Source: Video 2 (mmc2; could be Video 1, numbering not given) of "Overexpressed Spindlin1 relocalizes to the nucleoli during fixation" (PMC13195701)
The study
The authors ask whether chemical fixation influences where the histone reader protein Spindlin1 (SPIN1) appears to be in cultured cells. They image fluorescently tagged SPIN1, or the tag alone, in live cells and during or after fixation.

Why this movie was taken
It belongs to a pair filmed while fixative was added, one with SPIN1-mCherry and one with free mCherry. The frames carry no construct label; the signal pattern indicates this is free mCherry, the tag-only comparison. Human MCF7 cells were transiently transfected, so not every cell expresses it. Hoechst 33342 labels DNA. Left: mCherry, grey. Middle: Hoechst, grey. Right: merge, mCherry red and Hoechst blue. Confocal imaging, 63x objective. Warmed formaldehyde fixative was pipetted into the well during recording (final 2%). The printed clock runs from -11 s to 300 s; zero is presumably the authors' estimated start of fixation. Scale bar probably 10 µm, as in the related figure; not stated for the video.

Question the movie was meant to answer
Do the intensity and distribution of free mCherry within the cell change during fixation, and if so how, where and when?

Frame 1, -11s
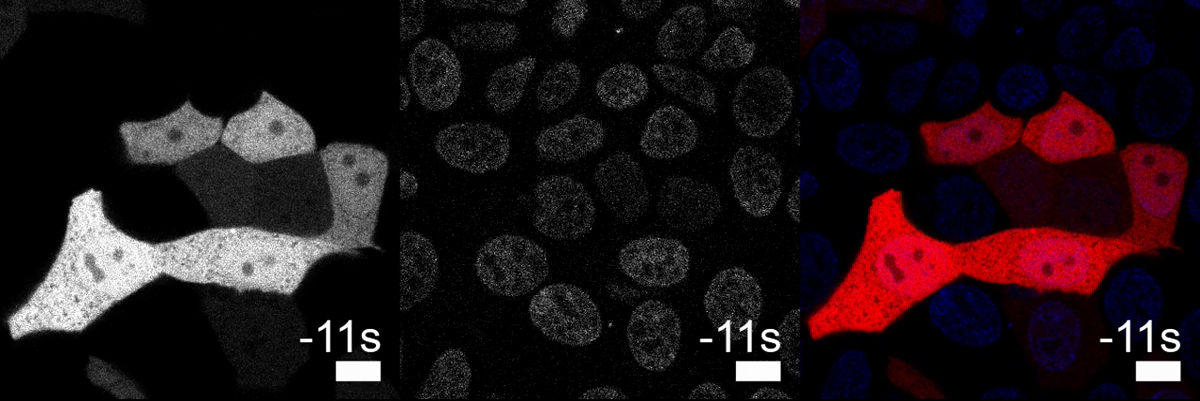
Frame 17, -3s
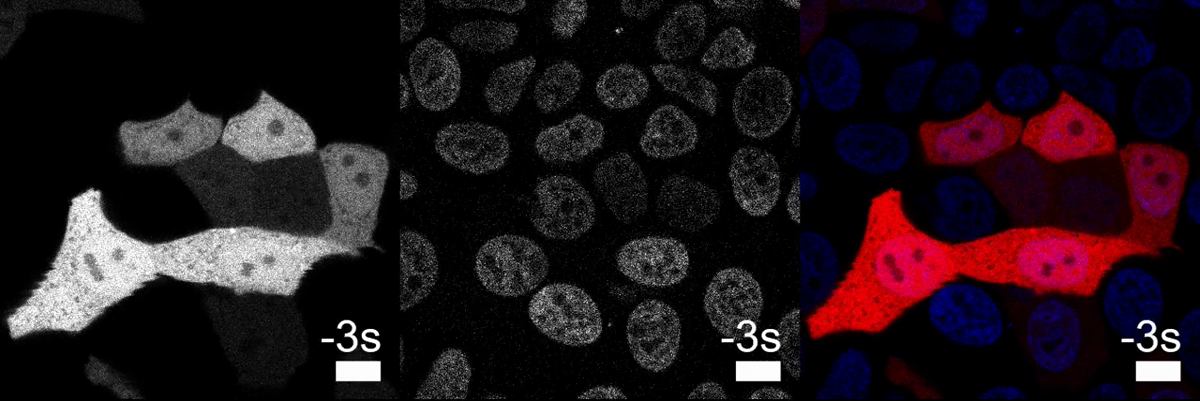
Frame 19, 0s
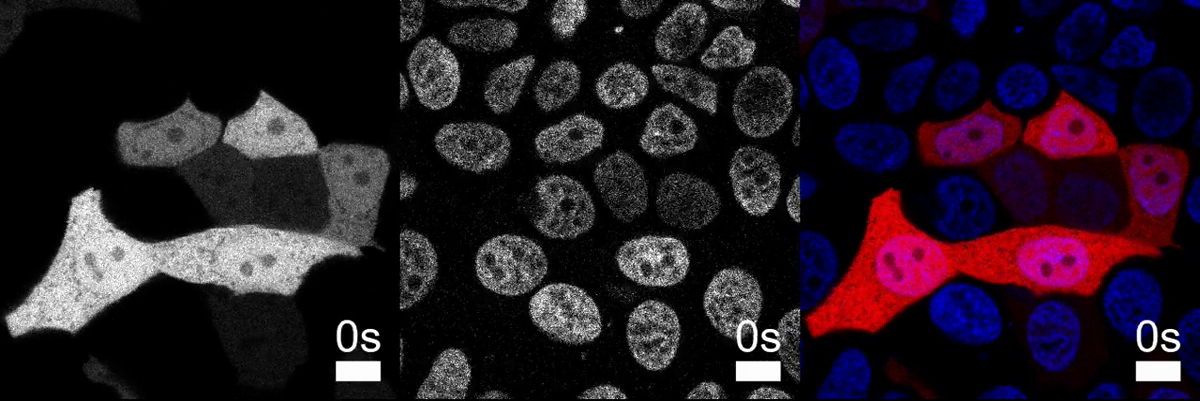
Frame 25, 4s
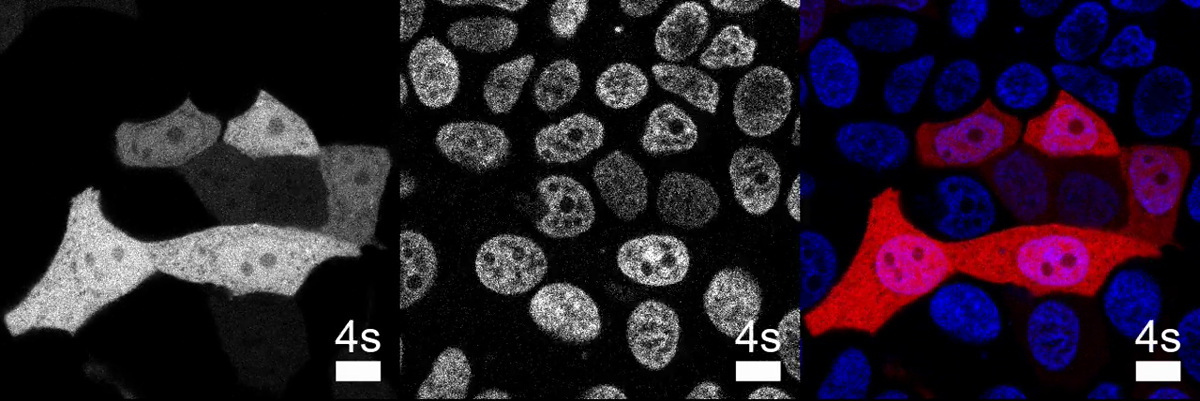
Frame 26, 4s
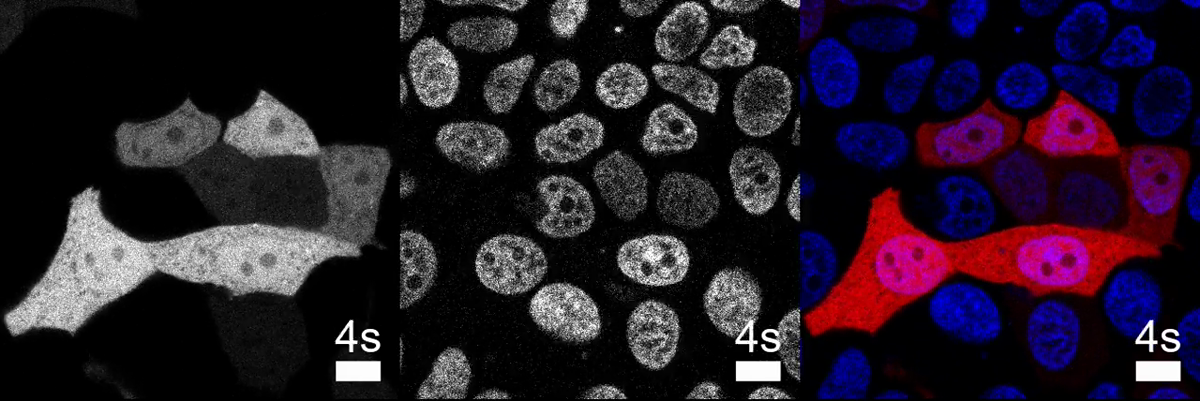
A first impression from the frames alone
Free mCherry loses part of its exclusion from nucleoli within about half a minute of fixative, and the loss lasts. Frames: nucleoli are strongly mCherry-poor before fixative (noted at about 0.5-0.6 of nucleoplasm). They are only mildly so afterwards (about 0.7-0.8), including at 111-154 s, when Hoechst shows the nucleolar holes as open as at the start. A constant background is a poor explanation: the space outside cells stays near black, and filling the gap by offset would take a background close to half the remaining signal. Clipping in the bright pair before fixative would make the true early exclusion stronger, not weaker. Inference: fixative may loosen the nucleolar condensate, trap mCherry as it diffuses through, or quench mCherry less in the nucleolus. This matters because part of the nucleolar change of SPIN1-mCherry could then be a general fixation effect, although free mCherry never exceeds the nucleoplasm.

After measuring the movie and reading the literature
Fixative partly erases mCherry's exclusion from nucleoli
Within about 15-20 seconds of fixative reaching these human cells, all eight nucleoli measured, which had looked dark because little free red fluorescent protein shows there, become less dark and mostly stay so; the paper's own graph already shows this, although its text calls the distribution largely unchanged.

Nucleoli are crowded bodies that partly keep out inert proteins. Before fixative, free mCherry signal in them is 0.5-0.65 of the surrounding nucleoplasm. What cannot be tested here comes first: there is no medium-only movie, second free-mCherry movie, FRAP, lifetime or z-stack, so the cause is inferred.

The observation itself holds. In 8 of 8 nucleoli in five cells the ratio is higher at 20-36 s than before, by 1.15-1.48 fold, whichever of three ways the measuring spot is placed. In the six that stay in plane, the pooled ratio goes from about 0.55 to 0.71-0.75 and stays to 300 s. My first run mixed two placement rules, which could have biased it; the strictest version lowers the late value to 0.71 but keeps the rise.

Obvious artefacts fall short. Focus drifts at 47-95 s and inflates the ratio then, but frames with Hoechst holes at least as deep as before still give 0.71-0.80, with the caveat that early Hoechst is dim. Clipping is at most 1%. An added background would have to supply over half of the late nucleolar signal in 5 of 6 and grow with expression, while two non-expressing nuclei read near zero. Dark cytoplasmic spots end with undiminished contrast, though one of two patches dips at 0-8 s, when the field jumps.

On cause, the evidence is divided. The ratio changes with a time constant of 5-8 s, nucleoplasmic dimming with about 24 s. Unequal dimming from time zero fits poorly. A fast loss of exclusion fits well, and free fluorescent protein is reported mobile for over 20 min in formaldehyde. But dimming delayed by about 9 s in nucleoli fits slightly better in every version, and the nucleolar signal itself barely rises. Entry of protein is not shown. Loosening, trapping and unequal dimming stay open, so the reader's interpretation is partly supported.

The wider point, that part of SPIN1's enrichment is general, is only a hint. SPIN1-mCherry rises about 1.5-fold, but in 11 nucleoli chosen because they ended bright, and a Hoechst-based choice failed to pick out nucleoli.

This is not new. Fig. 1C of the source plots the same rise for mCh, and Fig. 1B shows the compartments separating, although the text says its distribution "remained largely unchanged". Figs 2-4 show no free mCherry; the supplementary figures could not be read. What remains is a caution: the tag-only baseline also moves.

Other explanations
1. Delayed dimming inside nucleoli, with no extra protein entering (about 35%). For: best AIC in all four fits, lag about 8-10 s. Against: it has one more parameter, gives no reason for proportional loss afterwards, and free mixing should hide it (inference).
2. Trapping or weak binding in an altered nucleolus, as the paper suggests for SPIN1 (about 15%). For: Amytracker rises in fixed nucleoli of all cells. Against: free mCherry stays below nucleoplasm in all in-plane nucleoli and does not keep accumulating after 20 s.
3. Focus, optical mixing or refractive-index change (about 7%). For: the field jumps about 7 px near 8 s, focus drifts at 47-95 s, and one of two cytoplasmic patches loses spot contrast at 0-8 s. Against: Hoechst holes are as deep late as early; the rise persists long after that contrast has recovered.
4. Autofluorescence, Hoechst bleed-through or display offset (about 3%). Against: non-expressing nuclei read near 0; the extra signal needed scales with expression. The display floor is clipped, so a small offset cannot be excluded.
5. Clipping before fixative, or spot-placement bias: rejected (<=1% of pixels; three placements agree).

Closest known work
PMC13195701 (source, opened): same movie, same measurement, already plotted in Fig. 1B,C. Left as new: only the comparison of time constants and folds, and that is tentative.
PMC6288139 (passages opened): free FP stays mobile for more than 20 min in 4% formaldehyde, EGFP falls to about 30%; same mobility and dimming, no nucleolar measurement in the passages read.
PMC9817179 (passages opened): fixation changes condensate appearance of IDR proteins; no nucleolar exclusion of a free tag in the passages read.
PMC10201523 (passages opened): fixation-artefact account; nucleoli found only in its citation of Zarebski.
PMC4535772 (passages opened): PFA mislocalises plant HMGB-EGFP; no free-EGFP nucleolar ratio in the passages read.
PMC9543561 (Zarebski 2021, chromatin proteins move to nucleoli): not openable, known by title only; whether it tested an unfused tag is unknown.

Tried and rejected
Rejected as full explanations: focus, clipping, offset and bleed-through, general blur (with a dip in one patch at 0-8 s), spot-placement bias (it shrinks the late ratio from 0.75 to 0.71 at most), field shift (registered before measuring). Quench-only from t=0 fits poorly; lagged dimming could not be rejected and in fact has the best AIC. Small far-right nucleolus reaching 0.9-1.0 after 107 s: focus loss, its Hoechst hole also fills. SPIN1 nucleoli picked from Hoechst holes: failed as a test, since most spots are chromatin gaps, and its listing was cut off before the pooled fit. Three doubtful auto-picked SPIN1 spots were dropped before pooling. A check was a failed script.

